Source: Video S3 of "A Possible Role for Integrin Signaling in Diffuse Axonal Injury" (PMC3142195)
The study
The authors apply abrupt mechanical forces to cultured neonatal rat cortical neurons, by stretching the substrate or by pulling bound magnetic beads with magnetic tweezers, and examine how the cells respond and whether the type of attachment matters.

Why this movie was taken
It belongs to the bead-pull experiments, which compare beads coated with fibronectin (binds integrins) and with poly-L-lysine (PLL, nonspecific attachment). Here the bead is PLL-coated. Neurons, 4 or 5 days in culture on PLL-coated PDMS coverslips, were loaded with the calcium dye Fluo-4; the fluorescence is shown inverted, so darker means more signal. The protocol is a single 100 ms pull of 0.5 to 5.5 nN; the force used for this cell is not given. The red dot marks the bead location; the red arrow is an overlay added by the authors. Single panel; the printed clock runs from 0 to 27 min over 12 frames. Scale bar 50 µm.

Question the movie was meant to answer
After a brief pull on a PLL-coated bead, does the neuron's shape or dye signal change, and if so where and when?

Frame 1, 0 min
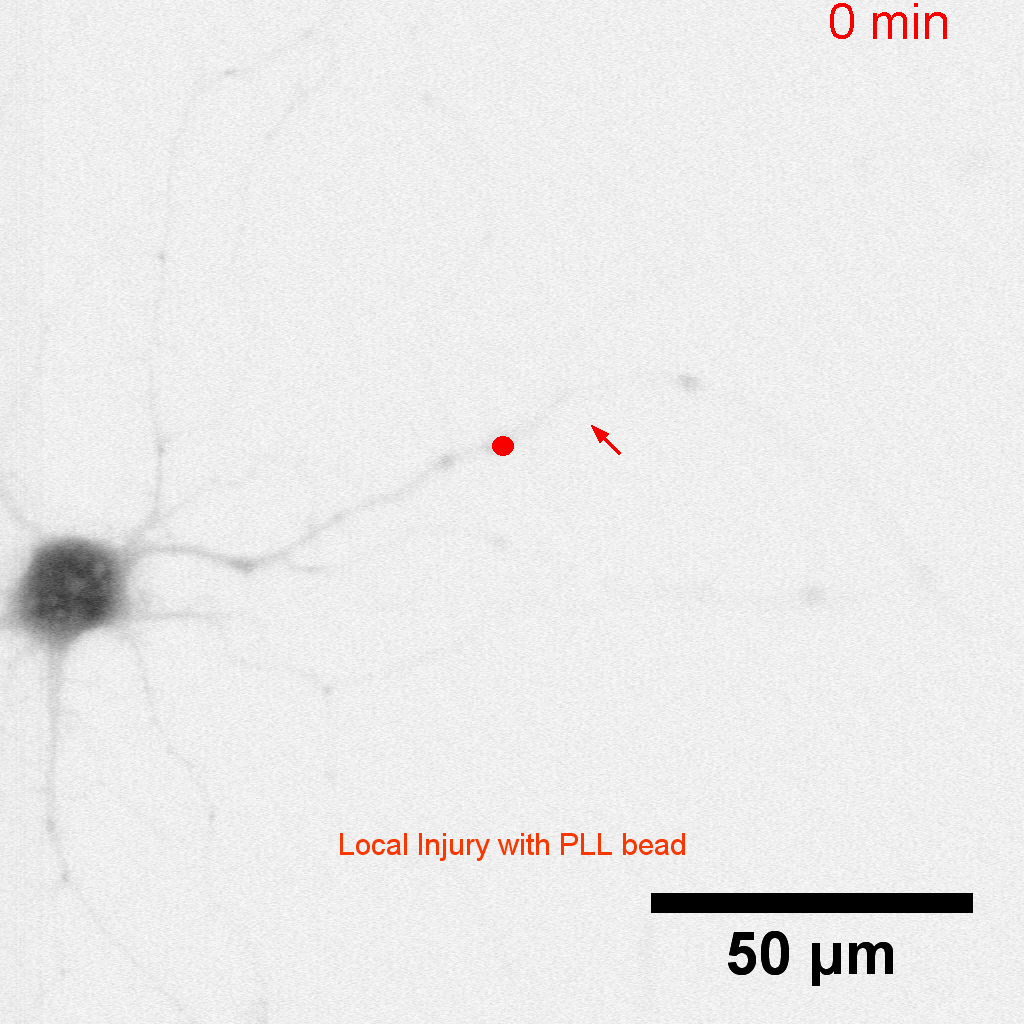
This is a young cortical neuron, 4 or 5 days in culture. Its rounded soma, about 16 µm across, sends out several thin, branching neurites held on the substrate by adhesion to polylysine. Microtubules and neurofilaments support such processes from within, while actin and spectrin brace the membrane. Pumps and exchangers normally hold cytosolic calcium near 100 nM, far below the level outside.

The experiment tests what one brief tug does at a single point on a neurite, roughly 60 µm from the soma. Polylysine grips the negatively charged cell surface nonspecifically, whereas fibronectin would engage integrins and, through them, the actin cytoskeleton. A pull could tear the membrane, open channels or disturb the cytoskeleton; calcium entry, local swelling or retraction might follow, or nothing at all.

For now the neuron looks intact: its soma is compact, and the pulled neurite runs continuously to the bead and faintly beyond it. The few small thickenings, some at branch points, are already there at 0 min and are the baseline for judging later swelling. The soma's strong Fluo-4 signal probably reflects its thickness and dye content more than high calcium, since this single-wavelength dye reports all three. The frame does not show whether the pull has already happened.

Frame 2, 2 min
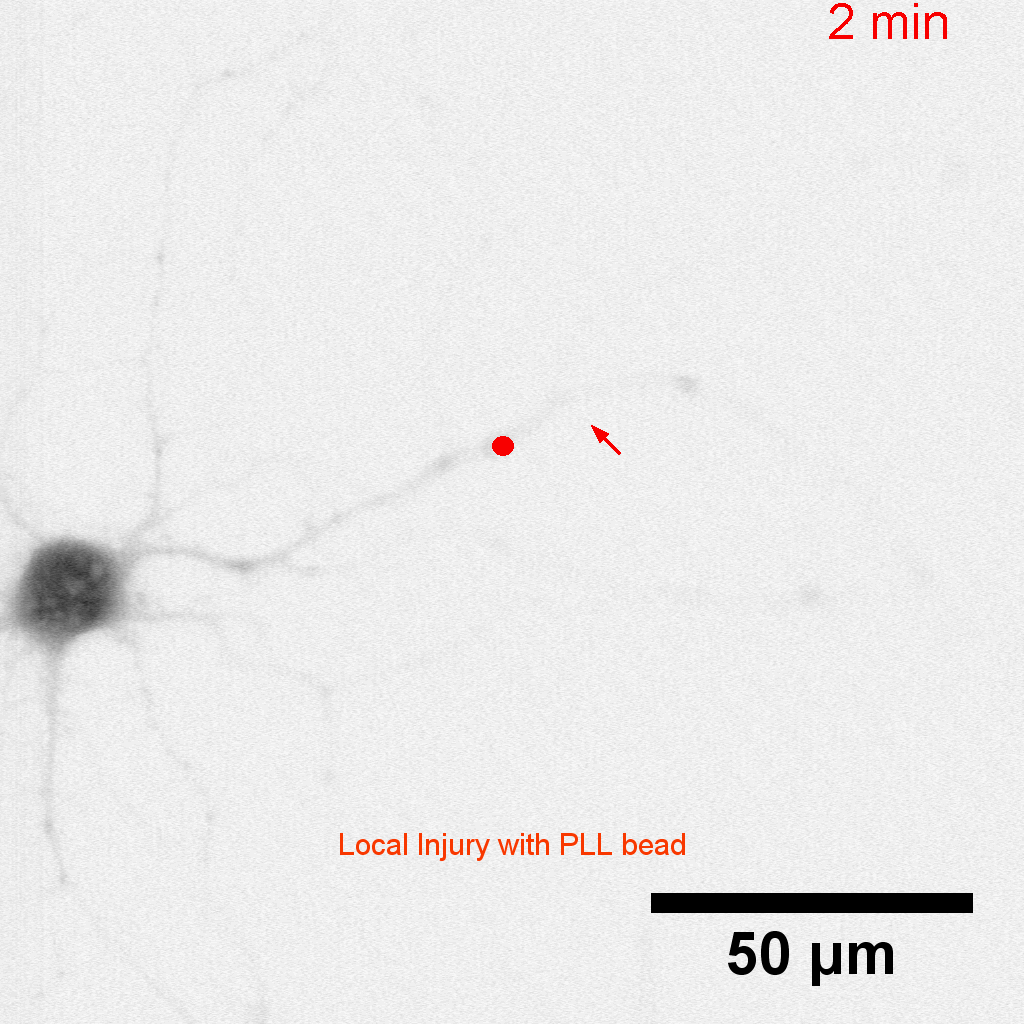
The neuron keeps its shape over these two minutes: its soma stays compact and evenly loaded with Fluo-4, and the pulled neurite still runs unbroken to the bead, without retraction or an obvious new swelling. If the pull has already been delivered, it neither severed the process nor set off a calcium rise large enough to be seen in the soma and still present at 2 min. A transient lasting seconds could have come and gone between frames.

The one possible local change lies beyond the bead, where the neurite is now easier to trace toward the small distal thickening, while several fine branches elsewhere look fainter. A slight calcium rise or a little more dye-filled volume in that stretch could explain this, but so could a small focus shift, since the thickening just before the bead also looks softer. It counts as a response only if it persists or grows.

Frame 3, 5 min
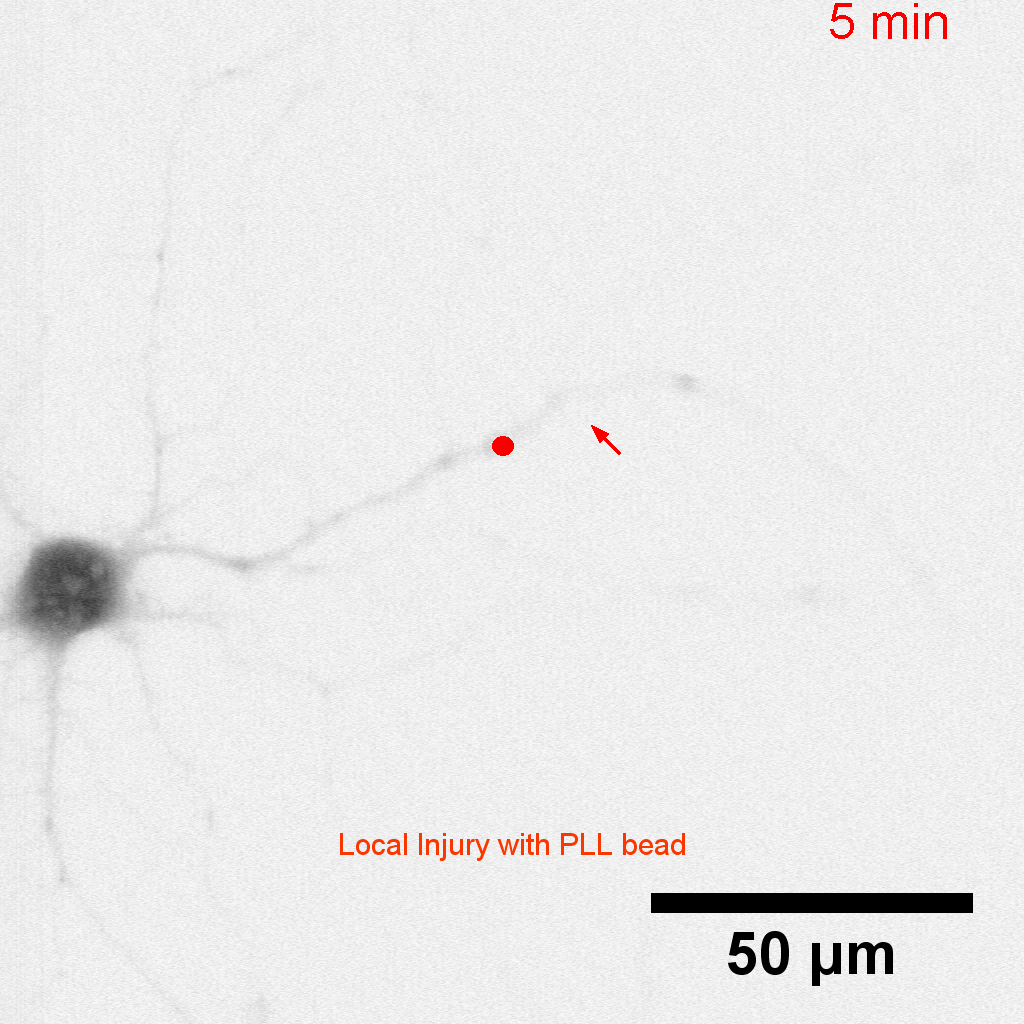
The neuron still shows no clear injury response at 5 min. Its soma remains compact with much the same Fluo-4 signal, and the pulled neurite keeps its course and its existing thickenings up to the bead. A sustained calcium overload would probably have raised the soma signal or rounded up the processes by now, so any disturbance is either small and local or has not yet developed.

The stretch beyond the bead remains traceable, and a slight thickening about 12 µm past the bead is perhaps a little more distinct, as is the established one farther out. This could be the start of a varicosity, where disturbed microtubules or membrane-skeleton let cytoplasm and cargo collect, or a modest local calcium rise. The change is close to noise, however: fine branches away from the bead also fluctuate slightly, some up and some down. The persistence makes this segment worth following, but does not yet establish a response.

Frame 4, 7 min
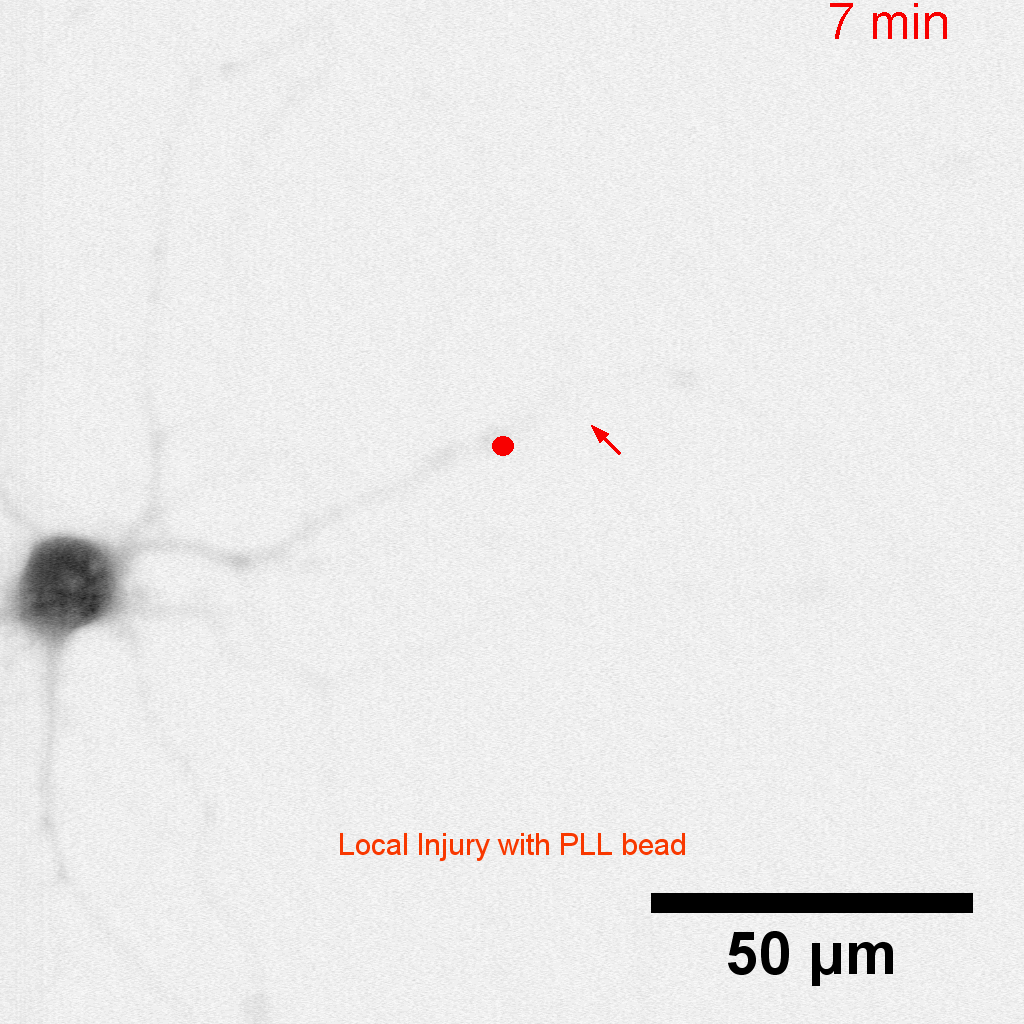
The neuron again shows no response that can be tied to the pull. The pulled neurite still follows the same path from the soma through its branch-point thickening to the bead, and it has neither broken nor drawn back.

Neurites on every side of the cell, including those far from the bead, look softer and fainter together, while the thicker soma keeps a crisp edge and looks slightly darker. A focal plane moved up from the substrate explains this better than calcium leaving all the processes while rising in the soma, though a small somatic rise cannot be excluded.

The possible varicosity just past the bead has almost disappeared and the established distal thickening has faded, which weakens my earlier suggestion of a varicosity forming there. Loss of signal in this stretch is not evidence of degeneration either, since such a thin process would be among the first to fade out of focus.

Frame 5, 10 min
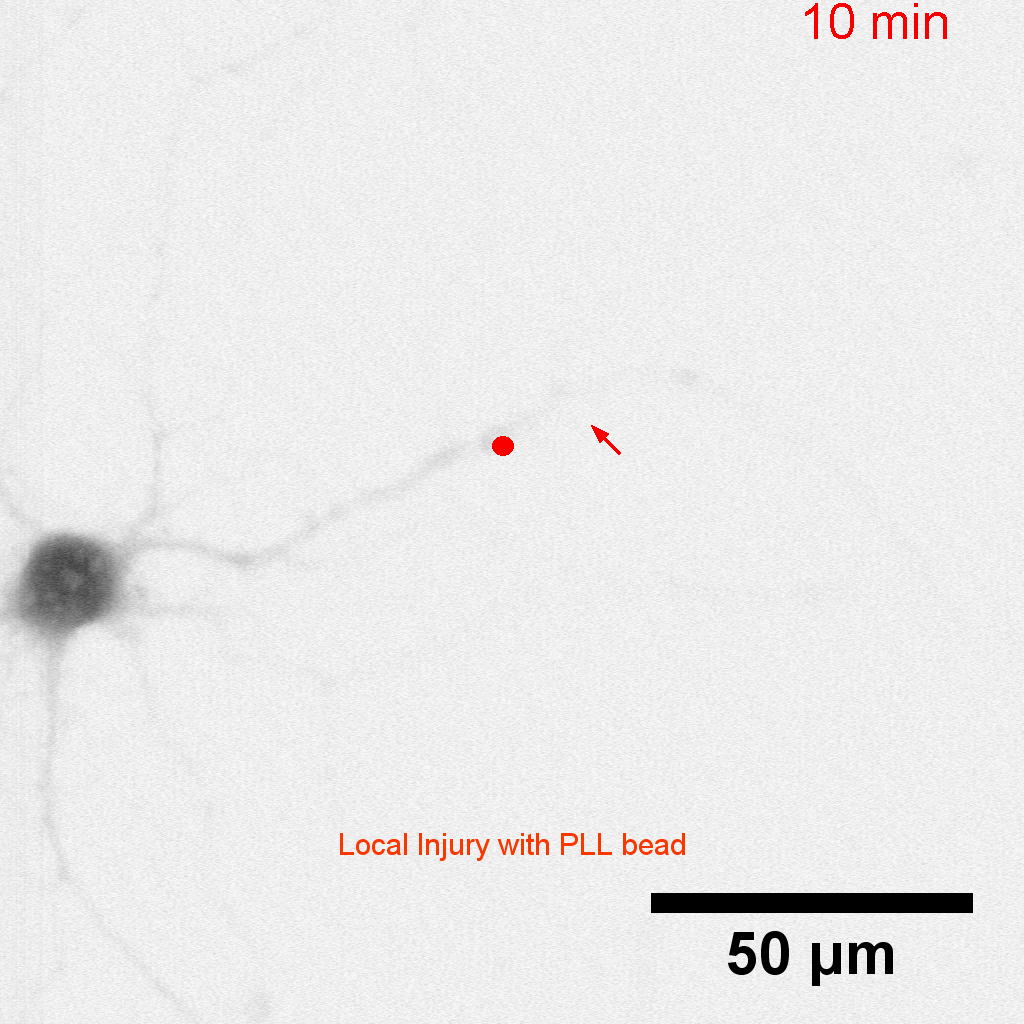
The neuron has kept its pulled neurite intact: by 10 min the process can again be followed from soma to bead and on through the distal segment, so the fading at 7 min was neither degeneration nor retraction. Neurites elsewhere have also sharpened while the soma has become paler and softer-edged. This reversal fits focus returning toward the substrate, and it argues against the sustained somatic calcium rise I left open at 7 min, although some bleaching may contribute.

The small thickening about 12 µm past the bead has reappeared where it was suspected at 5 min, on the line of the authors' arrow, and the established one farther out is clear again. Its return to the same place makes a real local widening more plausible, so I was too quick to discount it. It could be an early varicosity, where a disturbed cytoskeleton lets cytoplasm or cargo collect, but it remains faint and has not clearly grown beyond its 5 min appearance.

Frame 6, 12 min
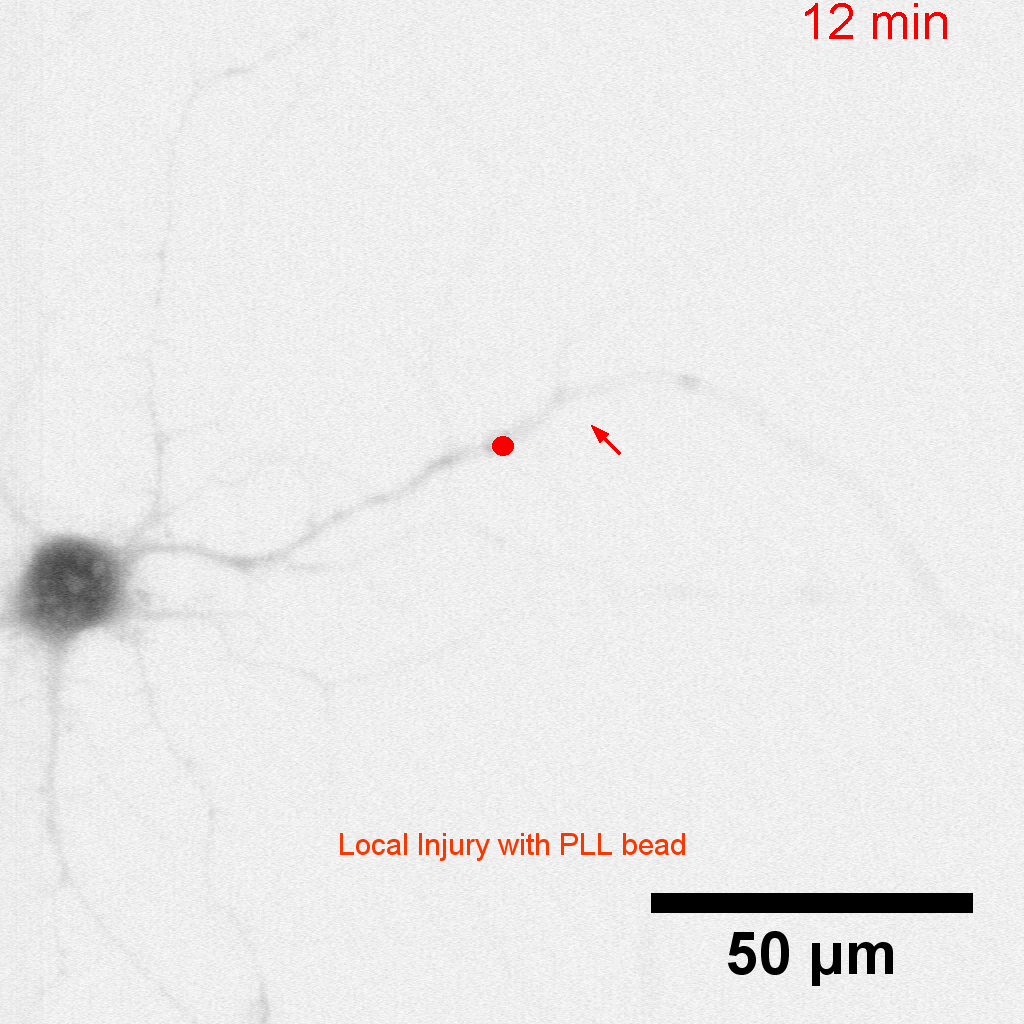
The neuron keeps its whole arbor at 12 min, but the pulled neurite has begun to differ from the rest of the cell. Its Fluo-4 signal is now about 1.4 to 1.8 times its level at 0 to 5 min, on both sides of the bead and along the distal part that curves away for another 50 to 60 µm. Processes on other sides of the soma, and a separate thin one running below the bead, are only back near their starting level, and the soma is slightly paler.

Neurites look about as sharp as in the first frames, so returning focus explains why fine branches have recovered since 10 min, but not the excess in the pulled neurite. A modest local calcium rise is a good candidate; added volume or a dye shift could do the same. The neurite has neither broken nor beaded, so this is a change of signal before any clear change of shape.

The thickening about 12 µm past the bead now gives off a visible faint side branch. That weakens my reading of it as an early varicosity, since neurites often widen at branch points, though a small added swelling remains possible.

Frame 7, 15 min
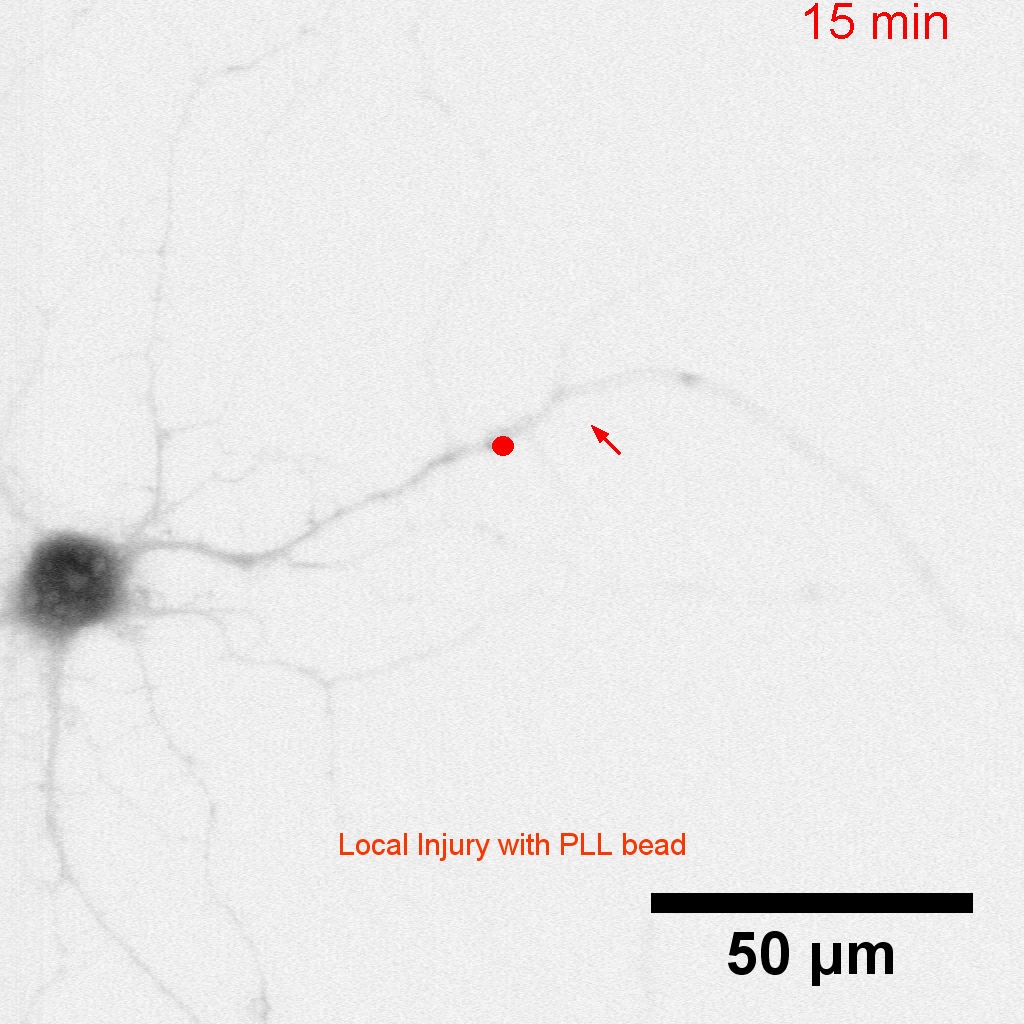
The neuron brightens as a whole at 15 min while keeping its shape. Soma signal is up nearly 20% since 12 min, and several neurites on different sides of the cell are up by about 20 to 80%, in total signal as well as sharpness. Focus alone would not raise the soma and its processes together, so a modest cell-wide calcium rise is possible, though a change in illumination could do the same.

The pulled neurite rises too and stays ahead of most of the arbor, at about 1.6 to 2 times its starting signal against roughly 1.1 for the soma. It is unbroken through the bead, and its distal part shows no beading or fragmentation. The thickening about 12 µm past the bead is a small, sharper node where the faint side branch leaves; it is slightly brighter but not clearly larger, which favours a branch point over a developing varicosity.

A thin process of roughly 65 µm now stands out as it reaches the neurite just before the bead, and a fine twig leaves just past the bead. The thin process was already faintly traceable in the first frames, so it has become more visible rather than grown in. The soma's pale, dye-poor spots, probably organelles or nuclear structures, were present before.

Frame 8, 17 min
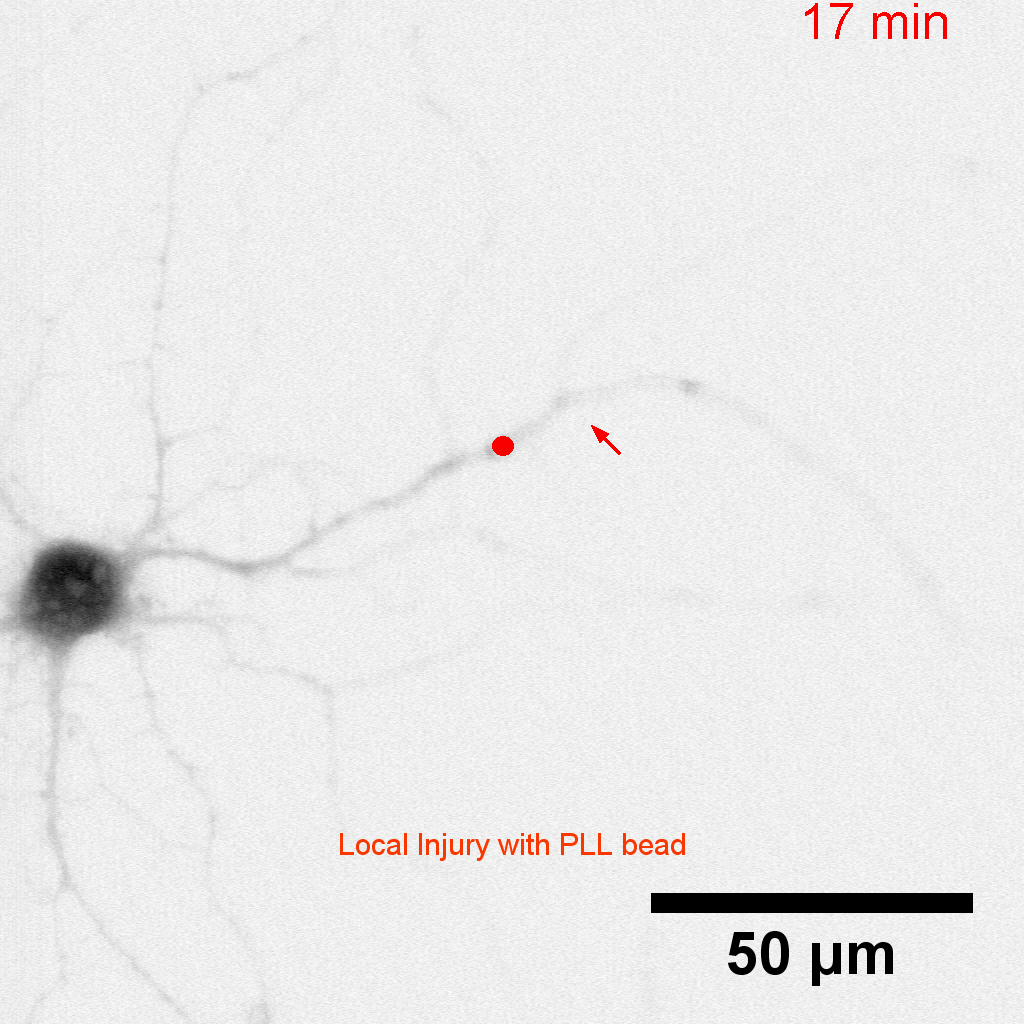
The neuron still holds its pulled neurite intact at 17 min, with no sign of retraction, beading or breakage on either side of the bead. The soma, the branch-point node past the bead and the distal thickening have all shifted together by about 1 µm. Their spacing is therefore nearly preserved, so this is stage drift rather than the neurite contracting or being dragged. The node has softened without widening, which gives no support to a growing varicosity.

The soma has darkened further, to nearly 20% above its level at 0 to 5 min, and its edge is crisper. Most other neurites look a little blurrier, yet their total Fluo-4 signal has held or risen as well. A focal plane moved up into the soma explains the blur and part of the soma's darkening, but not signal gained in soma and neurites together. This leaves the cell-wide calcium rise I considered at 15 min possible, with lamp or camera changes as the alternative. The pulled neurite and the thin process joining just before the bead remain raised relative to their start by more than the soma is. The compact soma shows no swelling that would suggest calcium overload.

